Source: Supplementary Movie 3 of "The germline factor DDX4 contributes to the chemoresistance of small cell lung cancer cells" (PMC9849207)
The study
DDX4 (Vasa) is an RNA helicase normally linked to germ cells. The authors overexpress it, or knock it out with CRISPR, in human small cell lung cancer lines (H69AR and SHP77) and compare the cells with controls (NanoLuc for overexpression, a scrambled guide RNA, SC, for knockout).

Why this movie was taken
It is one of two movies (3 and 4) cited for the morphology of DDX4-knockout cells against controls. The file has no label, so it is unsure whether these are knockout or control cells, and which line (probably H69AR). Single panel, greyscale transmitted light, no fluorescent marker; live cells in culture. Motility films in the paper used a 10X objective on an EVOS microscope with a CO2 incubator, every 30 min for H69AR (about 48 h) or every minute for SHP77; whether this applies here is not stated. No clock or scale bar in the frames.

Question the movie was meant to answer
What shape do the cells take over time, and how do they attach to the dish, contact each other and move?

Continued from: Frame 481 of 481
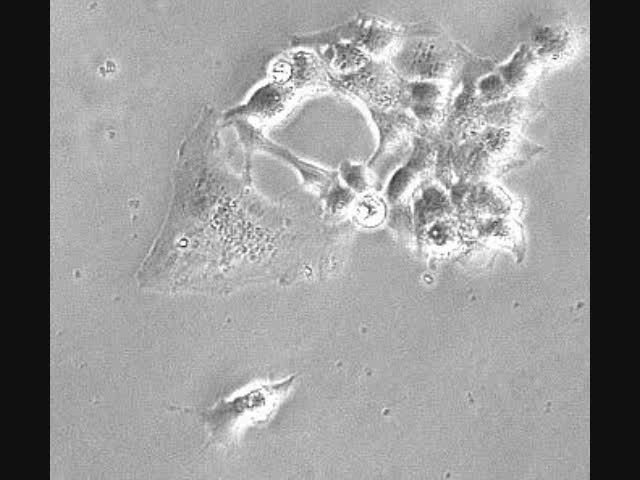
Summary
Substrate adhesion, actin-driven protrusion, cell-cell contact and actomyosin tension appear to set these cells' shapes, although none was labelled. The picture changes only once every five frames throughout: 97 images, or 48 h if taken every 30 min, as in the paper's H69AR films. Its companion movies hold 95-97 single images. The hours below assume this; sudden brightness jumps fall on ordinary steps and are not recording gaps.

The upper island spread from frames 1-61 and became a flat sheet by 172 (17.5 h), while the second island stayed compact. A protrusion joined them at 227-247 (about 23-25 h). An opening that began inside the sheet at about 250-277 narrowed briefly, widened into a taut polygon by 314 and persisted to the end, while smaller gaps opened and resealed. One cell divided at 72-92, with two daughters visible. Others probably divided at 227-247, 277-295 and 342-357, each within about 1-2 h, plausible for mitosis; a far-pair cell probably did so more slowly by 477. By 481 the far pair appears linked to the merged island by a chain of cells. The lone cell reshaped repeatedly but ended only about half a body length from its start.

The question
The movie partly answers it. The cells are mostly angular and adherent, spreading as contacting sheets (177, 277), with rounded cells among them. Attachment is uneven: broad lamellae and pointed anchors coexist with weakly held refractile cells, one of which probably detached at 307. Contacts are strong enough to keep the island merged from 247 onward, yet tear and re-form locally (402, 481). Movement is mostly local remodelling. The lone cell stays near its starting place (1, 177, 277, 402, 481), while the granular cell spreads and shifts outward. Adhesion and junctions are inferred from shape. Movie 4, the other film cited for this comparison, also shows cells gathering into flat islands with gaps between them, but neither file is labelled. Without genotype or a scale bar, the movie cannot show what DDX4 does, or give speeds.

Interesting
1. The granular cell becomes far larger and flatter than its neighbours (402, 481). It could be a polyploid giant or senescent cell, or several cells with hidden borders. A large, flat, granular cell also appears in Supplementary Movie 2, so it may not be special to this dish. I am confident of the size, not the cause. DNA and membrane stains, with senescence-associated β-galactosidase, would separate these.

2. The inner opening stays unsealed for about 200 frames (probably 20 h) and does not shrink after 314, while smaller gaps reseal. Rim tension may balance protrusion, or the cells may adhere poorly to that patch. Persistence is clear; the mechanism is a guess. Laser-cutting the rim and measuring recoil, inhibiting myosin with blebbistatin, and staining matrix and E- or N-cadherin would test it.

3. The lone cell neither travels far nor visibly divides, but from about 397 to 439 it shows two rounded bodies inside one outline. It may have two nuclei, from failed cytokinesis before the movie or nuclear division without rounding, or be two tightly joined cells; I am fairly confident of two bodies, not of what they are. A nuclear and membrane reporter would decide. Probable divisions occur in the islands instead, so neighbours might promote proliferation, but one cell is weak evidence. Tracking many isolated and clustered cells in both genotypes would test that.

